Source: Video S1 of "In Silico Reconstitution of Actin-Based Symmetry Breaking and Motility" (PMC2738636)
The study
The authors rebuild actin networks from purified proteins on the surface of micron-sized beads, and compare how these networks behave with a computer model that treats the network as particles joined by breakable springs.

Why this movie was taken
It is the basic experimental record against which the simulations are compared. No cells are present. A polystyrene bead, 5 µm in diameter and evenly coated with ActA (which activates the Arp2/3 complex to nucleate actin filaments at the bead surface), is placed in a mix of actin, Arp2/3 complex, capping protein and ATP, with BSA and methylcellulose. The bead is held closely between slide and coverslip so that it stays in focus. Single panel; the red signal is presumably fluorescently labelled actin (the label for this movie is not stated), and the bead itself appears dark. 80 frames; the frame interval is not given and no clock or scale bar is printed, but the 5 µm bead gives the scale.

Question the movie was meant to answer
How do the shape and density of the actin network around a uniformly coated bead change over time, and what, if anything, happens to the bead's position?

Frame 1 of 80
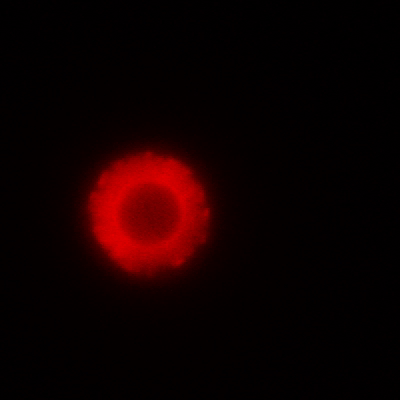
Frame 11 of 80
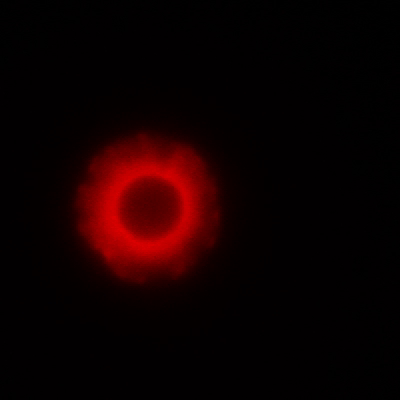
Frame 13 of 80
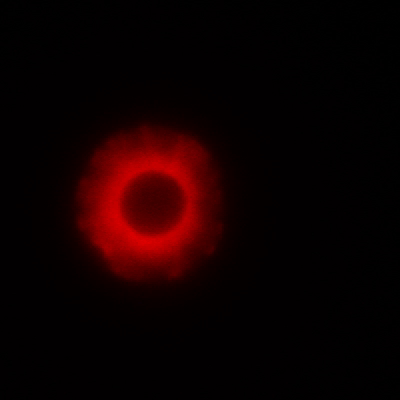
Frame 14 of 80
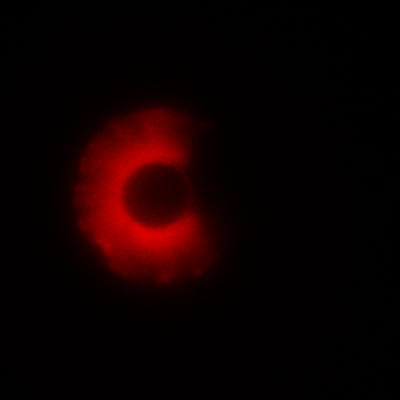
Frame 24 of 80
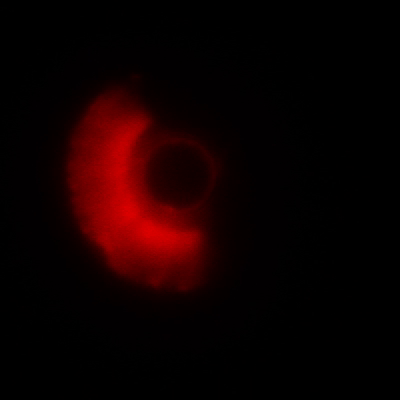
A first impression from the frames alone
The most obvious rim cleft does not become the crack. From about frame 3 the actin rim shows a radial cleft between the lump at the top and the upper-right shoulder, and it widens by frames 11-12. At frame 14 the network instead parts on the right flank, where the rim was smoother but the dense inner layer had narrowed and dimmed in frame 13. The movie shows both the cleft and the break site. My inference is that shallow tears in the outermost stretched layers are harmless, and failure is set by the inner dense network or by structure outside the focal plane. This qualifies the simple idea that visible rim defects choose the break site.

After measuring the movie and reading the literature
Most obvious surface gap did not become crack
In one of the two real beads checked, the most obvious gap in the actin shell's rim was carried along unbroken while the shell split about 70 degrees away, at a smaller gap; in the other bead the deepest gap was at the crack, and the paper already argues from simulations that early outer defects do not choose the break site.

An actin shell growing around a bead is stretched from inside until it splits. The first reader saw that the most obvious gap in the rim was not where it split, and argued that shallow outer tears are harmless. That holds in one of the two real beads I could check; the other, Video S5, has its deepest outer gap at -4 to 0 degrees, at its crack, in all three frames before opening. The test that would settle it, gap depth against crack angle in many beads imaged in three dimensions, cannot be run here.

In Video S1 the gap is real. It stays at 75-79 degrees in all 13 closed frames, darkens to 0.76 of its shoulders by frame 7 and refills to 0.87 by frame 13. Whether it is the deepest depends on the measure: 11 of 13 frames by outer-layer brightness, 2 of 13 by rim radius, 3 of 6 sampled by a rim-following band. Beneath it the inner layer is almost unaffected.

The shell parted between -23 and +31 degrees, best estimate zero. The top gap was carried from 77 to 107 degrees over unbroken inner network, so in this plane the crack did not start there.

Several results go against the reader. The right flank was not smooth: a gap near 9 degrees existed from frame 1, drifted to zero and lay at the break. Its brightness contrast weakened, but by rim radius it grew and outranked the top gap in frames 12-13. The inner layer dimmed at the break only in frame 13, while in frames 1-11 its faintest point was 28-39 degrees away. The outer layer was then reduced more than the inner, in S1 and in S5 as it opened, so inner-first failure is not shown. A random crack would usually miss any chosen gap, so one miss is weak evidence. Simulated rim minima shifted with threshold and were set aside.

The source paper already makes the general argument: restarted simulations fix direction late, 'rather than being determined early by defects in the initial outer network' (Fig 4E), and its drawing shows random outer rips with failure of the inner shell (Fig 8B). I viewed Figures 1-4 and 8 and read parts of Protocol S1; supplementary Figures S4-S6 were read only as captions. The 2005 experimental paper was not open.

Seen: one conspicuous gap surviving one rupture. Untested: why, and whether rim gaps generally matter. This is a partly misdescribed illustration of a published conclusion.

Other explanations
1. The rim does matter, through another cleft: the 9 deg cleft coincides with the crack, deepens by rim radius and is tied deepest by that measure in frame 12; S5 agrees, 3 of 3 frames. Against: its outer-band contrast falls, and with many clefts around the rim, lying within 10-15 deg of one is near even odds by chance (inference). About 30%.
2. A broad weak side selects the site: outer intensity is low over about -90 to +20 deg from frame 1, and heavily smoothed rim radius at the lowest threshold is often minimal near 0. Against: the minimum moves between -80, -36 and +10 with frame and threshold. About 30% as a contributor; not exclusive of the others.
3. A defect outside the focal plane: the simulated crack is a line in 3-D (Fig 2D). Untestable here; about 20% as a contributor.
4. Coincidence: a random crack misses one given cleft by more than 15 deg about 92% of the time (geometry), so one miss says little. This cannot be excluded and overlaps with the best explanation.
5. Artefact (saturation, repeats, drift): not supported. Brightness may have been rescaled between frames, but within-frame angular ratios are unaffected.

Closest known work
Nearest: PMC2738636 (opened, source): same conclusion, from simulation restarts. What is left as new is one tracked cleft in a real shell, contradicted for depth by the paper's own S5. PMC2737101 (opened): synopsis, entangled brittle inner network rips at one spot; no rim-cleft test. PMC3486854 (opened): spring model with breakable links; passages read discuss rupture near poles of ellipsoids, not rim defects. van der Gucht et al. 2005 (PMC1142378) was tried and is not in the open collection; refs 32 and 33 were not read, so whether anyone tested seeded defects is unchecked.

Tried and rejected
Crack opening from the top cleft: rejected by matching material across frames 13-14. Smooth right flank: rejected. Inner layer as an early predictor in S1: rejected, its minimum lay about 28-39 deg from the crack in frames 1-11; in S5 it lay at -16 to -11 deg, close to the crack, in 3 of 3 frames. 'The crack-site cleft became shallower': withdrawn as a general statement, outer-band contrast and rim radius disagree. Wide-search cross-correlation between frames 13 and 14 was ambiguous and replaced by monotone matching. Simulated rims lowest at the future crack early (against the reading): S8 frames 50-110 at 0-15 deg, S11 mostly -18 to -9 deg, S2 movie frame 20 at 4-5 deg for 2 of 3 thresholds; S8 and S11 changed with threshold and centre. S2 movie frame 40 (simulation frame 98) held at 3 of 3 thresholds, but this is later than the paper's frame 70-80 decision.

